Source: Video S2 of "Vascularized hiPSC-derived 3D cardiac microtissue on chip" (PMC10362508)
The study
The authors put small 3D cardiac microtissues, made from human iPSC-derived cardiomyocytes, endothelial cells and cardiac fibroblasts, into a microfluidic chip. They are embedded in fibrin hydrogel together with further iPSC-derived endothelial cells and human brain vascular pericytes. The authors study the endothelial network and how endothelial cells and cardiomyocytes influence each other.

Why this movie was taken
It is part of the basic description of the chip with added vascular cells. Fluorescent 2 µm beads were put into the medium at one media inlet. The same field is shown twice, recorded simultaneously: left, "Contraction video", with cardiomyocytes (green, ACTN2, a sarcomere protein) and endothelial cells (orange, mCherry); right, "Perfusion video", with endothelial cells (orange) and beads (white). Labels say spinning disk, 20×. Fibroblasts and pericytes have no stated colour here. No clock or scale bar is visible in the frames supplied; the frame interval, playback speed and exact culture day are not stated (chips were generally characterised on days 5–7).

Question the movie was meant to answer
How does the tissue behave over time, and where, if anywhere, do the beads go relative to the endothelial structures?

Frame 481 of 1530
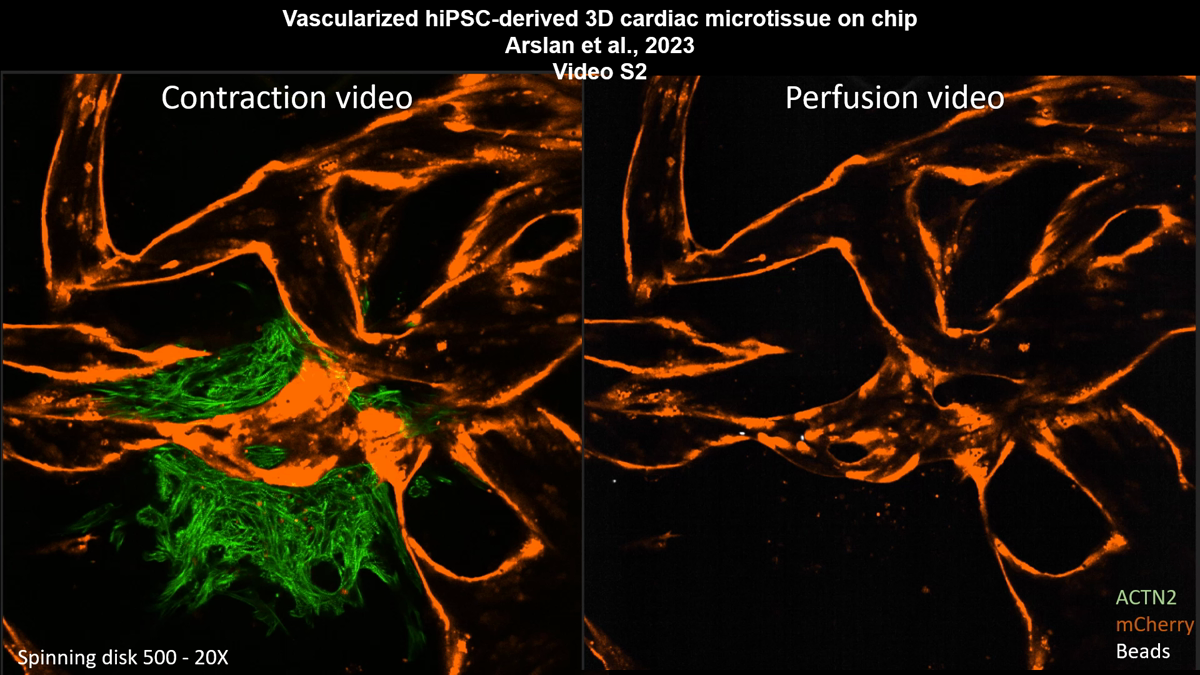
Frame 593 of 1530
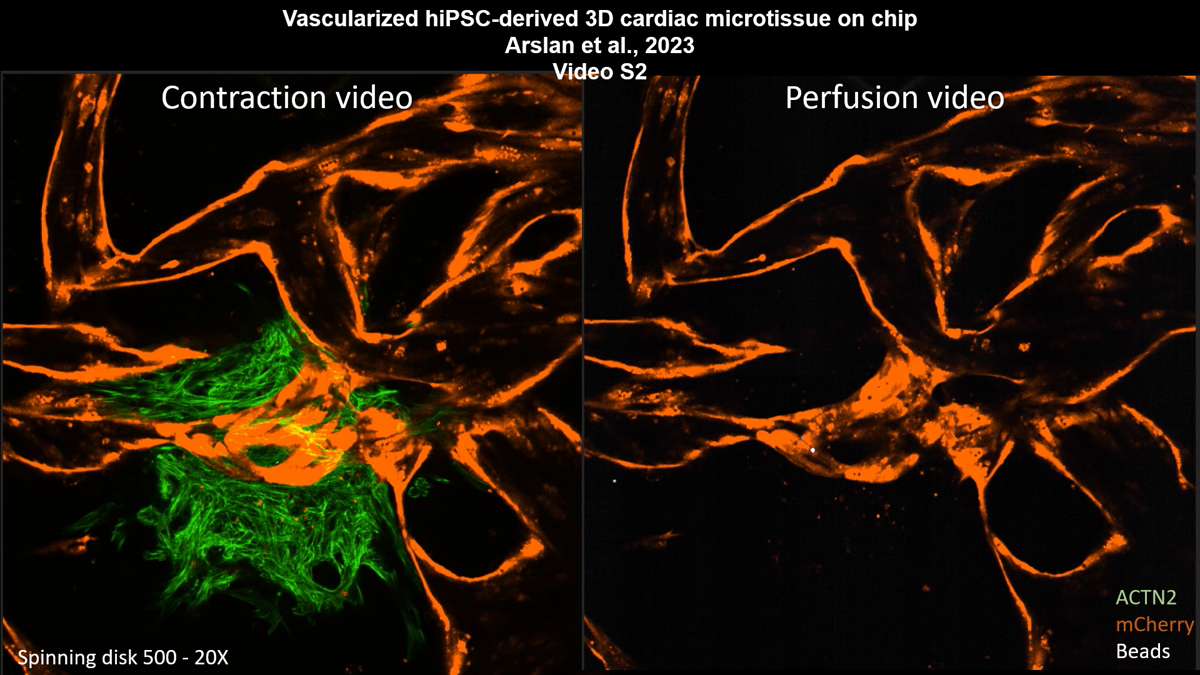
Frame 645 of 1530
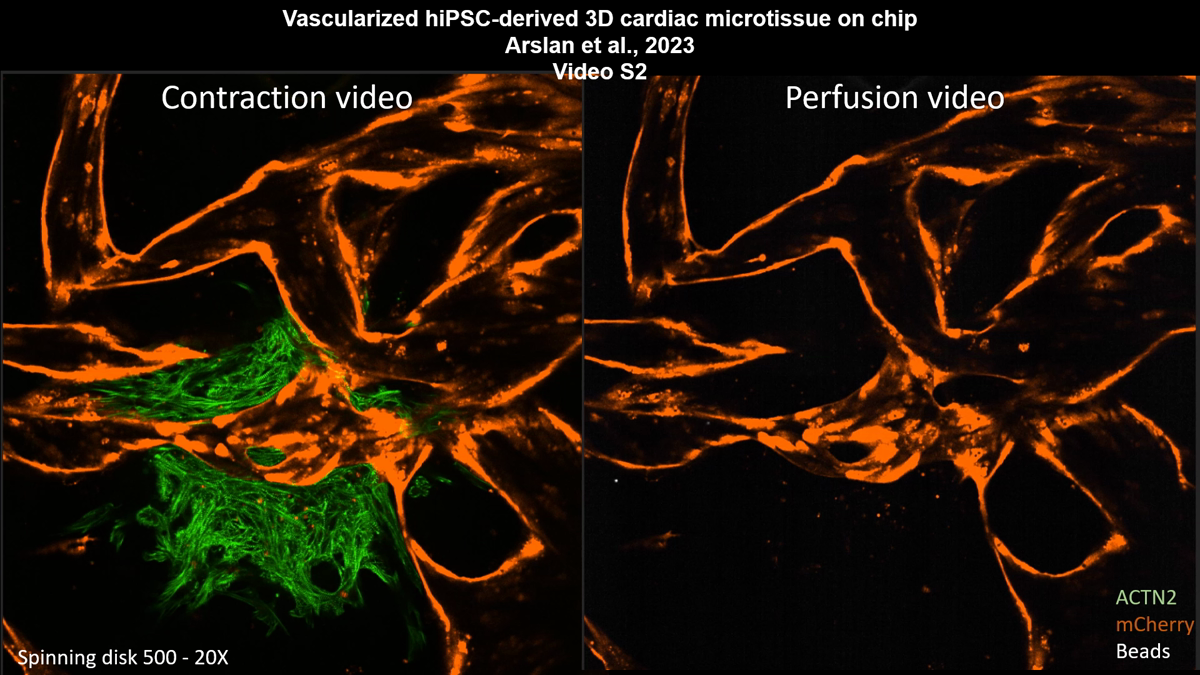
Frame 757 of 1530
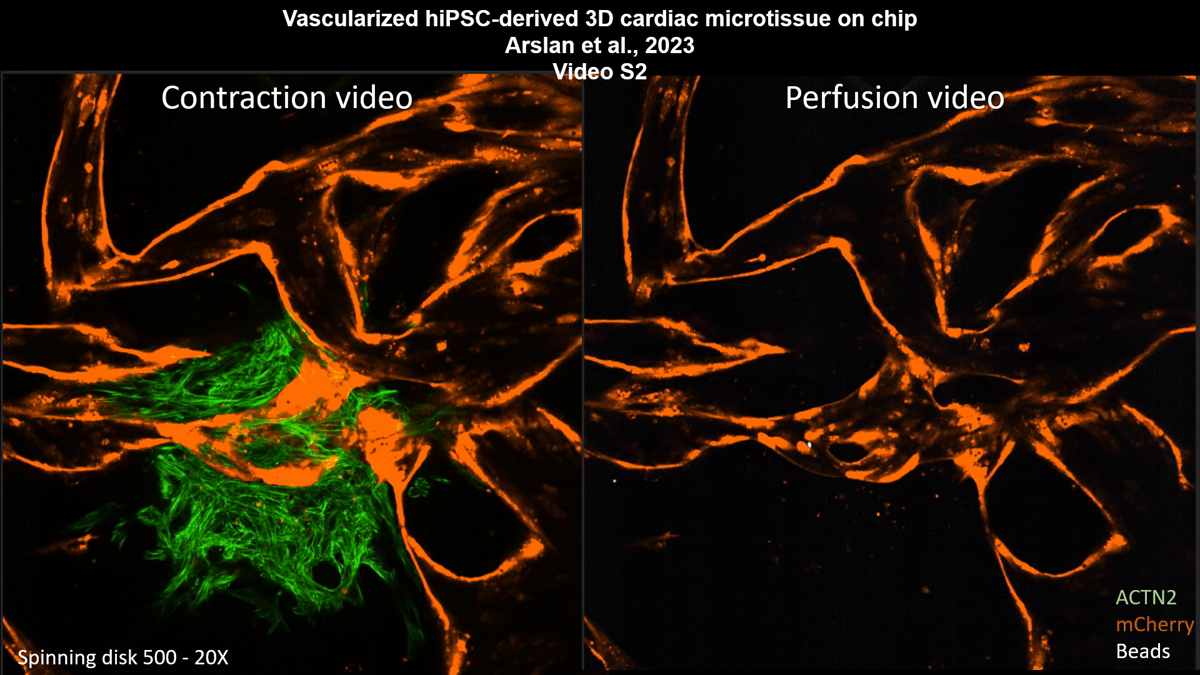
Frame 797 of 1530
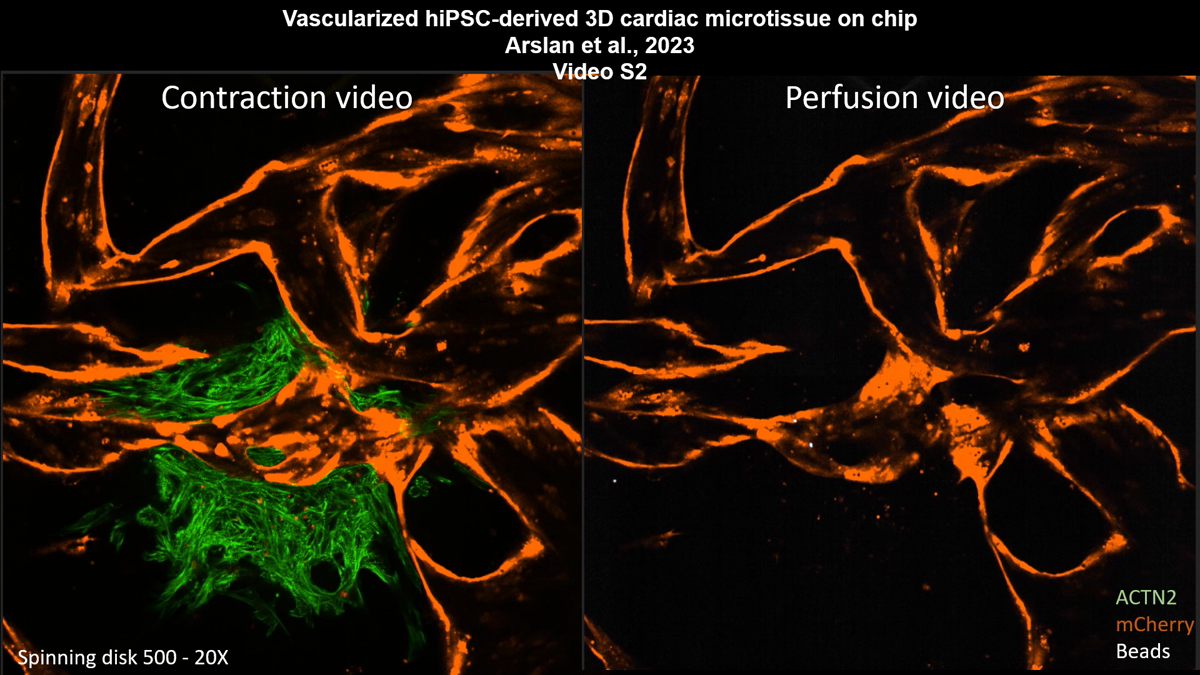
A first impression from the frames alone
The beat moves luminal fluid to and fro between the core and its feeding vessel. Seen: in two successive contractions, beads inside the core vanish and a bead appears upstream in the feeding vessel, drifting slightly away. On relaxation a bead is back among the core endothelial cells. In the earlier beat (frames 385-463), beads still outside the core only stalled, then advanced in large steps on relaxation. The feeding-vessel walls hardly move. Inference: cardiomyocytes squeeze lumen volume out against inlet pressure and the core refills by recoil, similar to coronary compression in systole. The background describes beating and bead perfusion but not this coupling. Bead identity across one exposure is inferred.

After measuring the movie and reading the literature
Heartbeats push vessel fluid backwards, then it returns
When the lab-grown heart tissue contracts, tracer beads near it in tiny vessels are often thrown back the way they came and return on relaxation, a to-and-fro flow that the authors already report.

Untested first: nothing supplied includes blocked beating, zero pressure head or volume imaging, so the cause is inferred from timing and geometry. The observation holds, and the authors already report it with the same cause.

The perfusion panel has 102 distinct exposures and seven contractions. The contraction panel is a loop with another beat spacing, so phase came from mCherry in the perfusion panel. Clear reversal occurs in two of seven contractions, the only two with beads at the core entrance. At frame 583, beads at x=211 and 222 leave and one bead appears upstream at 123; a bead is back at 214 on relaxation. At frame 796 the sequence is 205 and 220, then 131, then 217. At frame 385, beads still in the feeding vessel stalled or retreated. In an earlier beat they only slowed, and in the beat at frame 1006 two deeper beads vanished without appearing upstream. The last two beats are uninformative. A stationary bead and nearby walls move about 2 pixels, and towards the core, so tissue motion is not the cause. Bead identity is unproven: two leave, one is seen upstream.

Bead and mCherry images are probably offset in time, because even a stationary bead lags the tissue by one exposure. Beads lingering in a contracted core at frames 583 and 796 may reflect this.

Video S3 resolves identity better. One bead makes no backward step at rest (0 of 41), yet moves backwards in three of three beats while upstream of a bulging wall. Beneath the bulge it leaves focus and shifts little sideways; beyond it, it jumps forwards, once. Both walls move inwards. This fits squeezing, but the forward side is a single event. Video S1 has no beads.

One measurement sits badly with simple expulsion. Right-hand vessel beads appear mostly in contraction (11 of 18 exposures, p=0.04) and travel towards the core before turning away. Flow driven from elsewhere in the network therefore remains a live rival at about 0.15.

The Discussion describes "bidirectional flow as indicated by oscillatory movement of fluorescent beads". Fig. S1, "Cardiac MTs induce pulsative intra-microvascular flow", traces beads in both movie fields; Figs 1-3 show none. Retrograde systolic flow is also known in vivo. What is left is the displacement per beat, its sign against bead position in one bead, and the timing cautions: a footnote, not a finding.

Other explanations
1. Beads only leave focus while others arrive upstream (about 0.07). For: beads dim in contraction, one of two is lost in both main-movie beats, and the S3 bead itself leaves view or focus in 2 of 5 beats. Against: needs a new bead upstream in the same exposure in both beats; in S3 the bead stays visible in 3 of 5 beats, reversing in plane in two and jumping forwards in one.
2. Bulk tissue or stage motion (below 0.01): markers move about 2 px, in the main movie oppositely to the beads.
3. The fluid column is pushed by contraction elsewhere, not locally squeezed (about 0.15). For: right-hand vessel beads are seen mostly in contraction (11 of 18 detection exposures; circular-shift p=0.04, or 0.01 after a post hoc lag correction; few independent beads) and travel towards the core before turning away. Against: in S3 the sign changes across the narrowed segment, but the forward side is one event. Not separable in the main movie.
4. Assembly artefact in the perfusion panel (below 0.02): exposures are unique and rest motion is orderly. The contraction panel is an assembled loop.

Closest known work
PMC10362508 (opened): the source. Same observation, same cause, same beads, with traces. What is left: per-beat displacement, sign versus position (one bead), and timing cautions.
PMC8245389 (opened at passages): review citing retrograde systolic flow in subendocardial arterioles (Toyota et al.) and pulsatile, reversing epimyocardial capillary flow (Hellberg; Ashikawa). Same physiology in vivo; Ashikawa's reversal is in diastole, so phase differs between vessels.
PMC10858047 (opened at passages): beating vascularised cardiac spheroids on chip with dextran perfusion; no beat-driven flow in passages read.
PMC12004430 (not opened, abstract): iPSC-cardiomyocyte membrane ventricle generating pulsatile flow; not microvessels.

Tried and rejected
Using the contraction panel for phase: rejected, looped with a different beat spacing. Reading the one-exposure bead delay as viscous lag: unlikely, a stationary bead shows it too. Reading right-hand beads as expelled by the core: not supported, they approach it first. Video S1 as control: unsuitable. My earlier count of 4 beats in Video S3 was wrong; there are 5. First script ran out of memory, rerun in a check.

